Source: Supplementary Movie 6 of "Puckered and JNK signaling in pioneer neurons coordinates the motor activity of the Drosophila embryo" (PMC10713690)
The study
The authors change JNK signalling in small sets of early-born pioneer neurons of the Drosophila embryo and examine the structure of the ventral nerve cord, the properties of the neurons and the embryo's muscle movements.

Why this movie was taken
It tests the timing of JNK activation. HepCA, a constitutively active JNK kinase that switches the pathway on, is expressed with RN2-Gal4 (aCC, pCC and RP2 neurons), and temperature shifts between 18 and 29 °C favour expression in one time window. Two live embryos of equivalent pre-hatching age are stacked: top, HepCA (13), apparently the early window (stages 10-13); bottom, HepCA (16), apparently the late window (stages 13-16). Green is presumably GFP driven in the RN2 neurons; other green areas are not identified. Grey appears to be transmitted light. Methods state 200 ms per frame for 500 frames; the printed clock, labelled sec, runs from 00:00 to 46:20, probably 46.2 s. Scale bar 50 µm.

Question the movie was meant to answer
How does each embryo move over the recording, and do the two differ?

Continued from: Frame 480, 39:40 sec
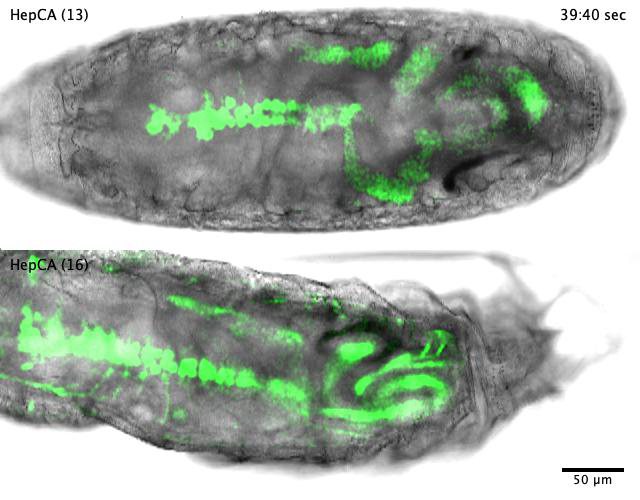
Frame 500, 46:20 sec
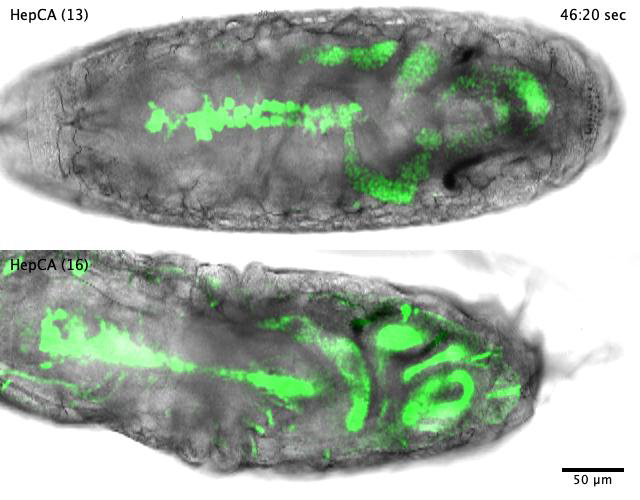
HepCA (16) rebounds after all, and its posterior body then relaxes behind a travelling fold. For about 0.6 s the tail keeps shortening, bunching the gut loops forward. By 42:00 it has sprung back some 70 µm into the crumpled shell, then lengthens only slowly, so hatching is incomplete as the movie ends.

Body-wall folds meanwhile move forward from beside the rear gut to mid-body, at roughly 60-70 µm per second. By the end they mark both flanks, with a wider, smoother body behind and gut loops spreading there. This repeats the sequence that followed the previous rebound at about the same speed, so a tail-to-head contraction wave is now the best explanation, although shell wrinkling may contribute and muscle is not labelled. On this reading the rebound is the tail relaxing as the wave moves on, with no grip to hold the ground it won. The cord front slips back by only about 15 µm.

HepCA (13) keeps its cord in place to the end, without a visible bout in roughly 100 s. The individuals differ strikingly, consistent with early JNK activation impairing coordinated motor output, but health, resting state or slight age difference could contribute.

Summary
Late embryos move when the nerve cord drives body-wall muscles segment by segment; shortening segments push fluid, gut and cord along the body. Elapsed times assume 200 ms per frame, because the clock wraps twice.

HepCA (16) first shifted its gut and pushed its head forward (to about 11 s), then repeated bouts of head retraction, thrust and bending until about 50 s. In at least three thrusts, near 19, 31-32 and 44-46 s, its pointed mouthparts drew the anterior shell into a spike, and from about 51 s a bulge stood at that spot. Little moved from about 50 to 63 s, least after 57 s. At about 75-77 s (third-lap clock 05:40-07:40) the bulge swelled and the head burst through. The animal then alternated forward strokes with rebounds: the tail refilled the shell by 85 s, advanced from 87 s, sprang back at about 89.5 s, advanced again near 94 s and rebounded once more. Hatching was unfinished at 99.8 s, although its cord lay more than 100 µm ahead of its starting position. Folds travelling from tail toward head after each of the last two strokes suggest contraction waves.

HepCA (13) kept its cord within about 4 µm of its starting position, with only small shifts of rear gut and body wall.

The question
The two embryos clearly differ. HepCA (16) moves in repeated whole-body bouts and partly hatches, whereas HepCA (13) shows no visible bout in about 100 s. Its cord is nearly superimposable at 00:00, 42:40 (second lap), 21:40 and 46:20 (both third lap). In HepCA (16), the same frames show the cord leaving focus, returning and moving forward, with the head beyond the shell by 21:40.

The movie answers the descriptive question clearly, but the timing of JNK action only partly. The difference fits greater harm from early activation. However, there is one embryo per condition, no control, and possible differences in health, resting state or exact age. Resting is also part of the normal programme: the paper's staged muscle movie (Movie 2) labels both a resting period and a short rest before hatching, each with little movement throughout its clip. GFP does not report neuronal firing.

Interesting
1. HepCA (16) hatches by strokes with large rebounds. The tail probably recoils as posterior muscles relax, while the opening grips the front. I am confident about the rebounds, less so about their cause. In the hatching clip of Movie 2, whose genotype is not labelled, the rear shell also crumples as the head leaves and later rounds out again, so a rebound need not be a defect. Counting strokes to complete hatching in matched controls would show whether anchoring is weakened here.

2. Gut and body wall move out of step in HepCA (16). After each of the last two strokes the gut recoils backward while folds travel forward some 240 µm in about 3.5 s, roughly 60-70 µm per second. In other work, waves speed up from about 10 s when first complete to about 1 s in larvae (PMC3631234); covering about half the body in 3.5 s lies between those. The gut may act as a loose internal mass displaced by segmental contraction. I am moderately sure; wrinkling shell could mimic folds. Muscle calcium imaging with a separate gut marker would test this.

3. In HepCA (13), a gap separates the frontmost labelled cluster from the rest of the cord throughout. Early JNK activation might have displaced or removed neurons there, but normal spacing or focal depth could explain it. My confidence is low. Three-dimensional imaging with Even-skipped staining in matched controls would decide.

